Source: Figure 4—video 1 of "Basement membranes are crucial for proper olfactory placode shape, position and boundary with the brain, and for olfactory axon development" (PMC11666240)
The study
The authors use the zebrafish sly mutant, which affects Laminin γ1, a major component of basement membranes (the matrix layer lining tissues), to ask what this component does in the development of the olfactory placodes (OPs), the adjacent brain and the olfactory axons.

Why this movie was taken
It follows the OPs over the period of the forebrain flexure, when the forebrain bends. Live Tg(omp:meYFP) embryos: a control sibling (left panel) and a sly -/- mutant (right panel). Green is membrane YFP in ompb-expressing OP neurons and their axons. Nuclei were also labelled with H2B-RFP for tracking, but are not shown. Labels mark the two OPs and the unlabelled brain between them. Confocal maximum projections, frontal view, dorsal to the top, one time point every 10 min; the printed clock runs from 0 to 1080 min, with imaging started at 22 hours post-fertilisation. Scale bar 50 µm.

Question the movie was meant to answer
How do the OP neurons and their axons behave over this period in the control and in the mutant, and do the two differ?

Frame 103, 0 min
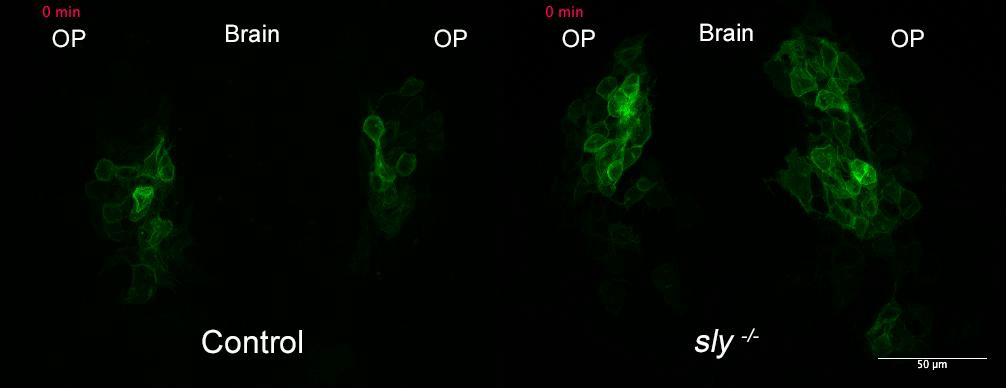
Each olfactory placode (OP) is a cluster of newborn sensory neurons beside the forebrain, and these neurons must send axons across the OP-brain boundary to reach the future olfactory bulb. Other zebrafish work shows that the placodes coalesce just before this stage, and that early axons lengthen partly because cell bodies move away from axon tips held near the brain. Basement membranes containing laminin γ1 line both tissues. They could separate OP from brain while letting them slide, keep the cluster compact, or guide growth cones into the brain. Removing laminin γ1 while the forebrain bends tests these roles.

At 22 hpf, *ompb*-driven membrane YFP already outlines neurons in both embryos, so differentiation has begun without laminin γ1. The control neurons are rounded or tapered, and some carry short processes, including one pointing dorsally along the brain-facing side. No axon bundle yet crosses the unlabelled brain in either embryo.

The mutant placodes show more and brighter labelled cells. One is stretched dorsoventrally into two groups, with a few labelled cells lying apart ventrally. This may be an early defect in cohesion or shape, but one embryo per genotype cannot exclude differences in reporter expression, stage or mounting.

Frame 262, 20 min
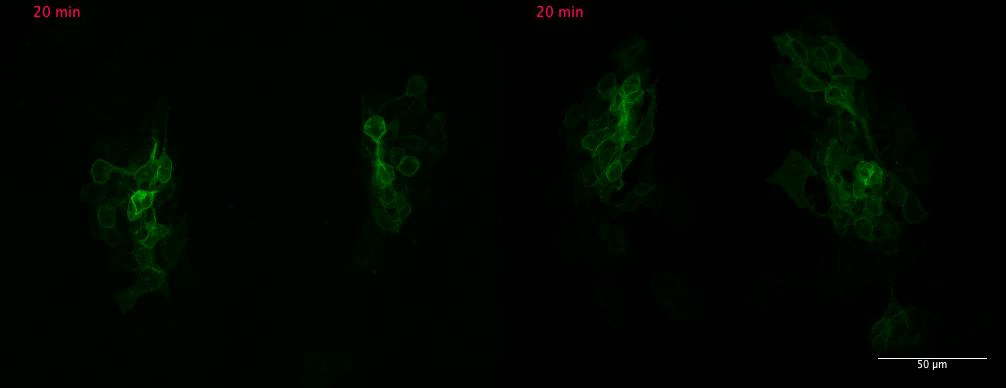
The neurons are remodelling cell by cell, and neither placode has moved as a whole. In the control, several somata sit away from the brain-facing core while staying tethered to it by thin processes. Lateral neurons shift outward by about 1-2 µm in both placodes, so in opposite directions, slightly more than their medial neighbours; a dorsolateral neuron keeps the long thread to the core that it had at the start. This fits axons being drawn out as cell bodies retreat from anchored tips, but the shift is too small to exclude active process extension. The short dorsal process on the brain-facing side grows stronger.

The mutant neurons also form processes, so laminin γ1 is not required for this first polarisation. Their YFP drops by about 40% in both placodes within 10 min while the control holds steady, so an imaging change probably exaggerated their initial brightness. In the stretched placode, a broad, angular cell of uncertain identity on the brain-facing side now has a wider gap from the main cluster, and the ventral outlying cells remain apart, one with a dorsally pointing process. Weakened cohesion is possible, but 20 minutes cannot establish it. No axon enters the brain visibly in either embryo.

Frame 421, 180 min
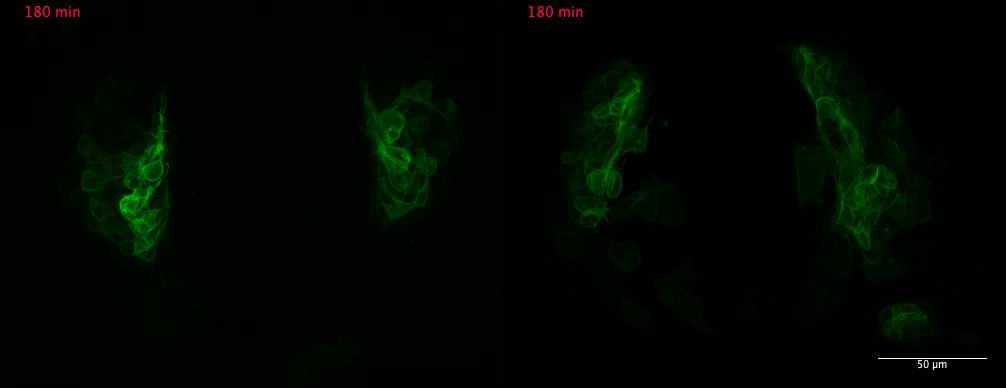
The control neurons are gathering their first axons into a common dorsal path along the OP-brain boundary while their cell bodies move away from it. A lone faint process becomes a denser tapered bundle in one placode, and a similar spike forms in the other. Tracked somata shift laterally by about 3-7 µm in both placodes, the lateral ones most, whereas the bundle shifts less than 2 µm. Movement in opposite directions on the two sides excludes simple drift. It fits retrograde extension, in which OP somata leave axon tips held at the brain wall (PMC5561127), combined with fasciculation as later processes join. Around 150 min, a bright neuron briefly projects obliquely to the boundary; by 180 min that reach is gone, so it has retracted or turned dorsally. The ventral tail draws up about 20 µm, leaving a compact cluster with a straight brain-facing edge.

The mutant neurons also align dorsoventrally, and fibre-like threads run through both placodes, so orientation does not require laminin γ1. However, their somata show no comparable outward movement. The stretched placode narrows dorsally without rounding up, and its ventral outliers remain separate, strengthening the case for poor cohesion. The broad angular cells look flat and process-free and may not be neuronal.

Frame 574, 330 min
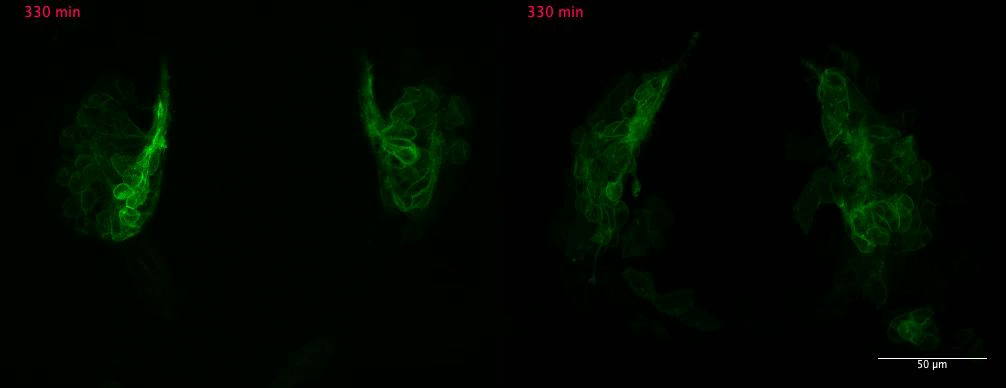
The control neurons are consolidating a single dorsal exit route. Axons join into a thick, tapered bundle in both placodes, and its tip gains roughly 10-15 µm. Most tracked somata shift a further 2-5 µm laterally while the bundle shifts only 1-2 µm, so soma retreat may still add some length, but tip growth now contributes most. Faint lateral neurons send threads to the bundle's base, and later neurons probably follow the pioneers. The tips probe with short-lived filopodia, some pointing toward the brain around 230 and 280 min. In other embryos OP axons have entered brain territory by 26 hpf (PMC5561127), within this interval, so the dorsal bundle may already be crossing the border, which is unlabelled here.

The mutant neurons can also extend axons. Between 260 and 280 min one placode sends out a thin process some 25 µm dorsomedially, from the placode's dorsal end rather than its medial face, but its swollen tip then barely advances. From the same placode, a bulb-tipped process and a finer thread point ventrally, suggesting that laminin γ1 helps set a shared direction. Mutant cells do not separate outward as in the control. The stretched placode shortens dorsally but stays ragged, without a comparable tapered bundle, and its ventral group remains detached.

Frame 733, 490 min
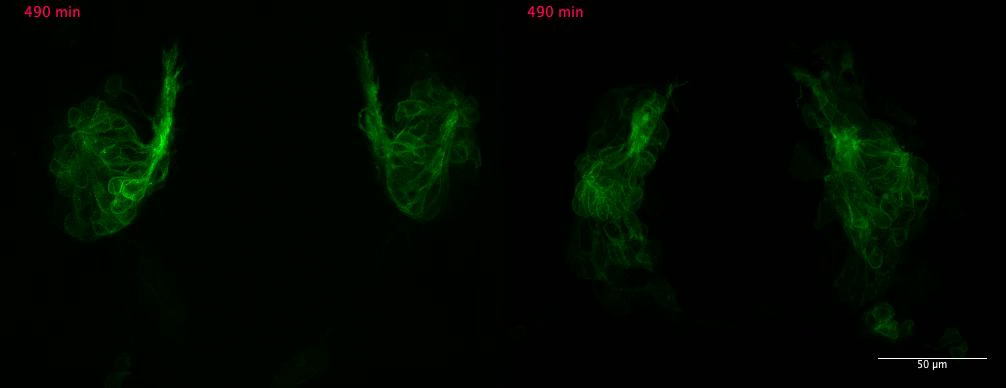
The control neurons now show two poles: axons feed one medial bundle while probable dendrites gather laterally. As more lateral neurons become visible, their processes fan onto the bundle's base, and in one placode rounded somata ring a lateral focus where fibres meet. Dendrites building the future sensory surface could explain this; the other placode has a similar lateral streak. The bundles thicken, but their tips advance only about 5-10 µm. Filopodia reach medially, notably around 410 and 460 min, and the ends fray into fine branches. Other work finds omp-class axons already inside the olfactory bulb at 30 hpf (PMC8725463), the age reached here, so this fraying could be exploration within the brain; no boundary is labelled to show it.

In the mutant, the long dorsomedial process is lost by about 380 min, so laminin γ1 may help stabilise axon extension; retraction and breakage both remain possible. Its fine ventral thread first lengthens, curving ventromedially for at least 30 µm by 410-430 min, then vanishes by 470, so growth is possible but misdirected and unstable. Fibres also pile into a dense tangle on the brain-facing side of both mutant placodes, probably axons that cannot leave, while others converge laterally. The stretched placode gains a thin dorsomedial strand with little tip advance, and its ventral group stays detached.

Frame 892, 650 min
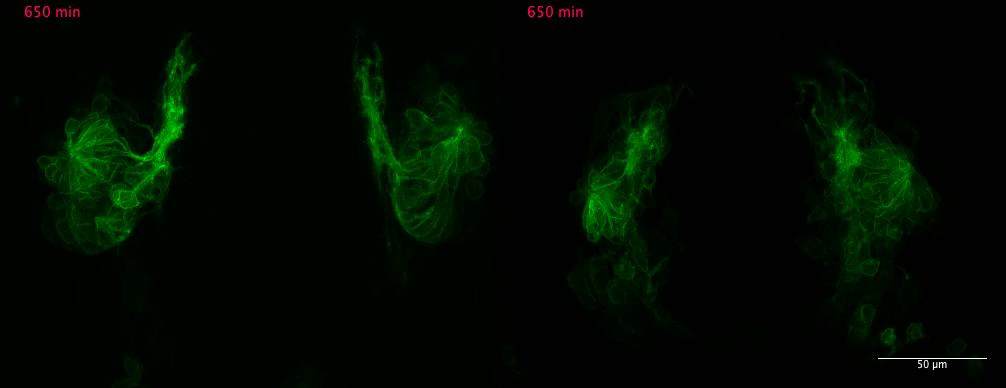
The control neurons are becoming bipolar sensory neurons as the placodes begin to move. In one placode, a loose lateral focus sharpens into a rosette of probable dendrites, while axons on the opposite side narrow into a neck entering the bundle. Both rosettes descend about 6-7 µm and move 3-4 µm laterally in opposite directions, so the placodes part from each other while their axons stay medial. A bright ventral neuron now shows a distinct axon of about 20 µm; its soma shifts about 4 µm, so retreat may explain some of the exposed axon, and rearranging neighbours the rest. Both bundles loosen distally into interwoven strands; one tip leans medially and acquires a fork. This suggests continued sampling or local defasciculation.

The mutant also sharpens its lateral fans, especially from 540-590 min, strengthening the case that dendritic convergence does not require laminin γ1. These fans descend about 5-6 µm but do not move apart by more than about 1 µm. Mutant axons still fail to form a comparable bundle: one dorsomedial strand fades, while the stretched placode keeps a dense medial knot and thin, curving dorsal strands. Its ventral cells separate into rounded individuals, consistent with poor cohesion, though cell death could contribute.

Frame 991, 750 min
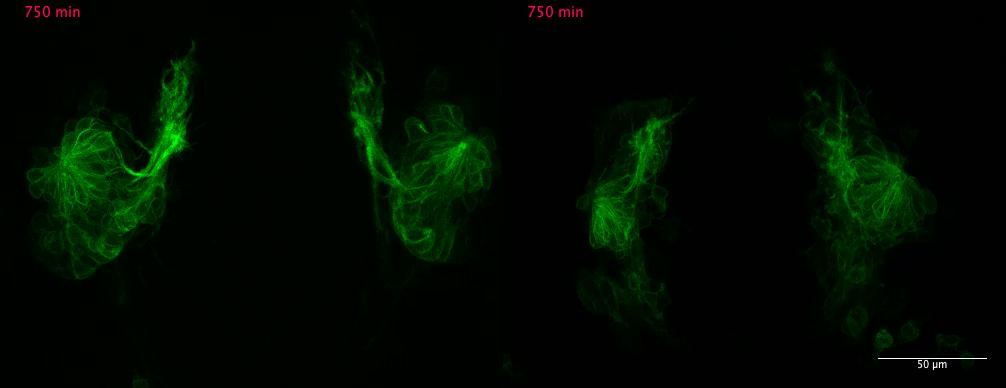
The control placodes are moving ventrally, but their axon side descends faster than their rosettes. Axon necks, bundles and distal strands drop roughly 6-9 µm on both sides and a bright ventral neuron about 9 µm with its axon still joined, whereas the rosettes drop only 4-5 µm. The rosettes also move outward, by about 4 µm in one placode and 2 µm in the other. Rigid drift of the embryo cannot produce such uneven movement; the bending forebrain carrying the axons could, with the rosettes perhaps held by neighbouring tissue. The bundle shows no clear stretch between neck and distal strands, but the path from rosette to bundle lengthens. Axons remain tightly gathered at the neck and loose distally, and faint strands extend dorsally beyond one bundle. A medial thread around 730 min is brief.

The mutant placode that lost its early axon now aligns fibres from its lateral rosette into a dorsomedial strand with a tapered tip, so laminin γ1 is not strictly required for local bundling. In the other, the medial knot loosens while a straight, swollen-tipped process grows dorsally; exit remains disorganised. Both lateral fans move medially by nearly 4 µm, opposite to the control. The detached ventral cells persist with intact outlines, weakening the cell-death explanation and favouring poor cohesion.

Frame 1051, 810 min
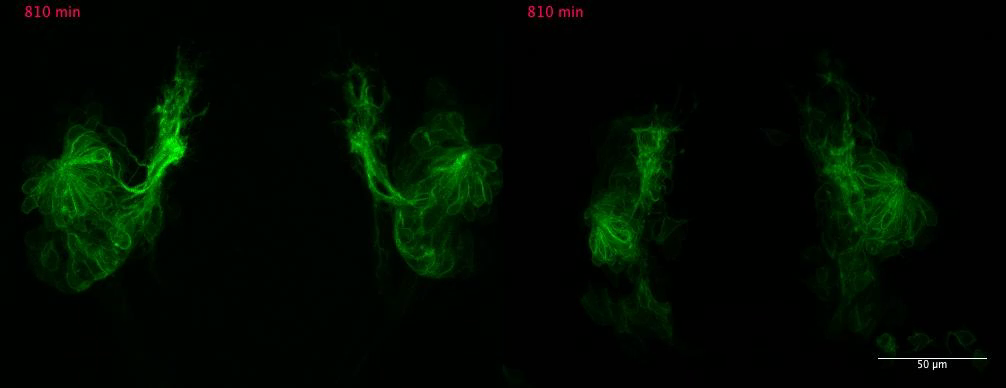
The control neurons keep being repositioned unevenly. In the placode with the clearest view, the axon neck, ventral somata and distal mesh drop roughly 6-7 µm, the bundle's dense base about 5 µm, and the rosette only about 4 µm. The axons from the rosette therefore sag into a deeper arc. A round ventral neuron travels with the neck, its axon still joined. In the other placode the bundle's base drops about 8 µm and its rosette about 5 µm. The flexing forebrain may be carrying the axon side down on both sides, or growing placode tissue may push the exit point. One distal end frays into fine medial branches, which suggests continued exploration.

The mutant placodes also shift ventrally, by about 5-8 µm, so this movement does not need laminin γ1. The tapered strand loses its dorsomedial point by 800 min and ends bluntly, splayed to both sides, so most of its axons have stopped advancing together. A fine filament still probes dorsally from this end from about 790 min, with fainter ones on its medial side, so growth-cone activity has not ceased. In the stretched placode, the straight process bends into a curve. Lateral fans persist, and ventral cells stay detached.

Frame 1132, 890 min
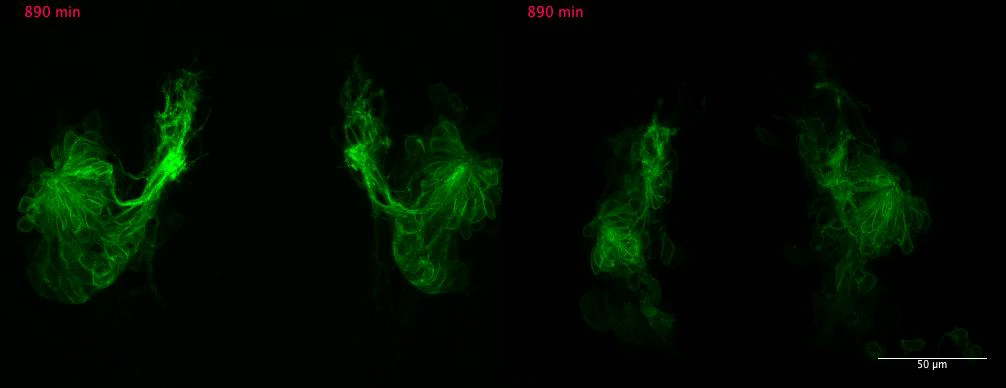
The control neurons are now carried ventrally more as a unit, with less uneven sagging. In the clearest placode, the rosette, axon neck, bundle base and ventral somata all descend roughly 5-7 µm. The rosette and neck also slip about 3 µm laterally while the bundle base holds its mediolateral position, so the axons between them probably lengthen slightly. This fits cell bodies moving away from anchored axons, though flexure or drift could explain the shared descent. In the other placode, fibres at the base brighten from about 840 min into a compact knot with an open mesh beyond it, and a thin strand holds its dorsal ground as the somata descend, so some tip growth is likely. Zebrafish omp-class axons cluster into protoglomeruli at around 36 hpf (PMC8725463), the age reached here, so the knot could be an early one inside the bulb.

The mutant's blunt axon end is reshaped but does not advance. Its lateral arm withdraws by about 870 min, leaving a narrower end with a medial spur, and the fine dorsal filament that tipped it throughout gains little net length. Mutant growth cones therefore stay active without laminin γ1 but make no lasting progress. The other placode keeps its curved, hook-ended strand, and the ventral cells remain detached.

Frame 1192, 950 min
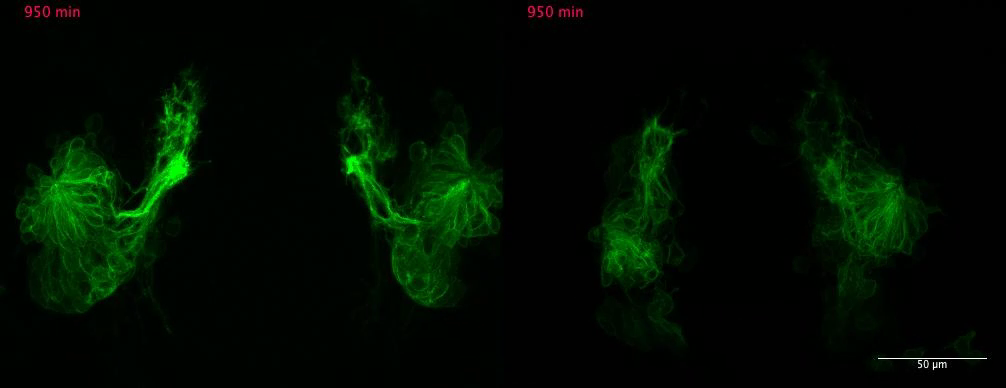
The control neurons are gathering their distal axons into knots as the placodes still descend. In one placode, the knot brightens above two parallel fascicles, and a fainter cluster appears beyond it in the mesh from about 900 min. In that placode the rosette sinks about 6 µm but the knot and mesh only 3-5 µm, so the axons between are drawn out. In the clearest placode, the neck sinks about 5 µm and ventral somata about 4 µm, while rosette, bundle base and mesh share a shift of about 3 µm, which leaves little stretch. Both knots move about 2 µm toward the midline, from opposite sides, so this is not drift. At almost 38 hpf the knots fit early protoglomeruli, which form at around 36 hpf (PMC8725463) in the olfactory bulb. Brain entry is therefore likely, though it is hidden in projection.

The mutant's axon end opens into a loop with two arms; its medial arm reaches out around 920 min and shortens again, and the dorsal filament thins and shortens without a net advance. Its lateral cluster moves about 5 µm toward the brain while the strand stays. In the stretched placode, the hooked strand fades and the medial fibres stay tangled while the lateral fan sharpens. Dendritic order thus outlasts axonal order without laminin γ1.

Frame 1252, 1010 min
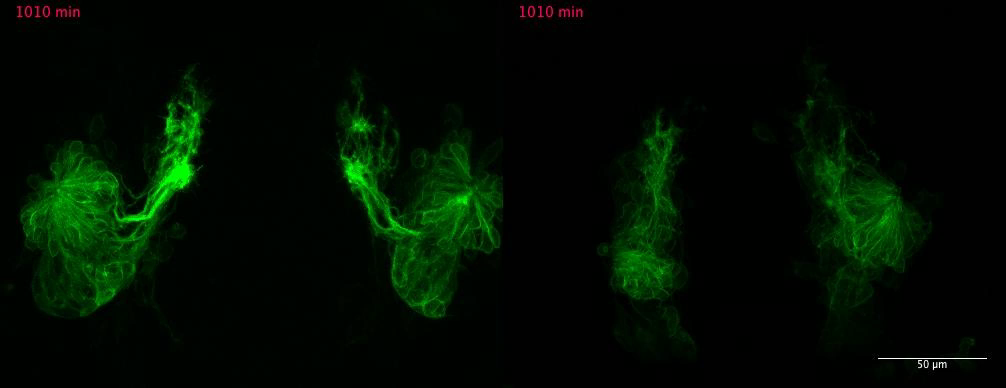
The control neurons are reorganising the far ends of their axons. In the clearest placode, rosette, neck, knot and mesh all shift by the same 2-3 µm, so stretching has stopped there. In the other, the rosette and neck sink about 5 µm but the knot and mesh only 2-4 µm, so its axons are still being drawn out. In this placode, the faint cluster dorsal to the first knot sharpens from about 970 min into a second, star-shaped focus, while nearby fibres open into a lateral loop. Omp-class axons separate into several distinct protoglomeruli at around 36 hpf (PMC8725463), so a second focus just after 38 hpf fits early terminal zones. Overlapping fibres or branching growth cones remain possible, and the unlabelled brain leaves entry unproven.

The mutant's forked axon end loses its medial arm and becomes a narrow, frayed tip. Its cell cluster drops roughly 7 µm and shifts about 7 µm toward the midline, while the strand and tip move only 2-3 µm, so the strand is deformed and its far end held; some axon anchorage may therefore persist without laminin γ1. In the stretched placode, thin, beaded dorsal strands that were already faintly present become clearer around 990-1010 min as the straight process shortens to a bright stub. Neither mutant placode forms a comparable knot beyond its cells.

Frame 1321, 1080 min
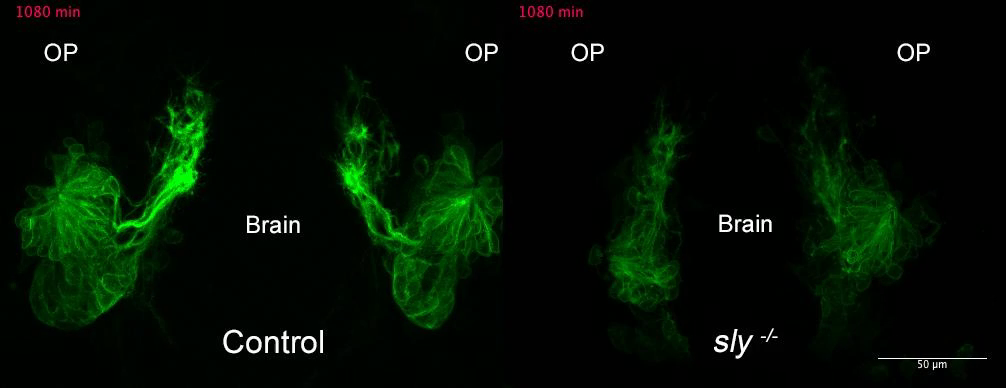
The control neurons end the movie with little further stretching, as rosettes and axon ends now move almost together. Rosettes shift about 1.5-2 µm and the knots 2-3 µm, while one neck and the ventral somata sink 4-5 µm, so the ventral part of the placode is still spreading downward. The second focus persists and descends with the first knot, which favours a lasting gathering site over chance overlap. Knots extend medial filopodia, one about 8-10 µm long at 1060 min, but these withdraw. Their age and form fit early protoglomeruli, so brain entry is likely although unproven here.

The mutant's axon strand thins; its dense end moves only 1-2 µm while the cluster sinks about 5 µm, and its fine dorsal filament lengthens by about 5 µm, so these axons remain held and active. In the stretched placode the lateral fan blurs and rounded cells edge it, so dendritic order may decline late; mutant signal also falls after 950 min, which could contribute. Overall, without laminin γ1, neurons still differentiate, polarise and extend axons, but in this embryo they fail to keep compact placodes, to move away from the brain or to form stable shared bundles with knots, probably through lost adhesion, altered tissue mechanics and failed axon exit or guidance.

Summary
Olfactory neurons stay in the placode and must send axons across two tissue borders into a brain that is itself bending. At 0 min, YFP-positive neurons have few processes. By 180-330 min, control neurons gather into compact placodes and their axons form one tapered dorsal bundle on the brain-facing side, as cell bodies move laterally away from it. From about 490 min, probable dendrites converge laterally into rosettes. From then on the placodes sink and part from each other while the axons stay medial, and the distal axons gather into knots from about 840 min. Tissue movement probably draws axons out, though unevenly: stretch in one placode is slight after about 890 min.

The lateral movement separates the genotypes. Tracked control somata move outward by up to about 14 µm between 0 and 330 min, and the rosettes separate by a further 15-20 µm, while the knots lean a few micrometres toward the midline. The mutant placodes sink too but do not part; their lateral fans end roughly 20-25 µm closer together. Mutant neurons differentiate and extend axons, but fibres pile up in medial tangles and only weak, changeable strands leave.

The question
Partly answered. The two embryos clearly differ. Control neurons form compact placodes that move away from the brain-facing axons, leaving a thick, persistent bundle linking the two (330, 750, 1080 min). Mutant neurons form elongated, fragmented placodes beside the brain, with detached ventral cells throughout, and their axons extend, retract or fray without a comparable bundle (330, 890, 1080 min). Laminin γ1 thus appears necessary for placode shape, lateral displacement and shared axon routing, but not for neuronal differentiation, first axon outgrowth or ventral movement. Control axons have probably entered the brain by mid-movie, since omp-class axons are in the bulb at 30 hpf in other fish (PMC8725463), but the unlabelled brain and projected depth leave this unproven here. One embryo per genotype, already different at 0 min, cannot separate tissue deformation from axon exit or guidance as the primary defect.

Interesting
1. Control axons condense into knots, with a second focus in one placode that is faint from about 900 min and sharp after 970. These are probably early protoglomeruli, which form at around 36 hpf (PMC8725463), close to this time. Confidence is moderate. Three-dimensional imaging with presynaptic and brain-boundary markers would test this.

2. Mutant neurons still form lateral fans (540-950 min), so dendritic polarity may depend on neighbours or apical cues rather than laminin γ1. I am fairly sure of the fans but less sure they are dendrites, and one blurs late. Apical and ciliary markers, with tracking of single neurons, would tell.

3. Mutant axons stay active without lasting progress: the dorsomedial process present by 280 min is lost by about 380, a ventral thread grows at least 30 µm and vanishes by 470, and a fine dorsal filament persists from about 790 min while the bundle end behind it splays, forks and narrows. Growth cones may lack stable adhesion, or a missing exit may block them. Confidence is moderate for the instability and low for its cause. Mosaic transplants, local laminin rescue and sparse labelling could separate these explanations and exclude signal loss.

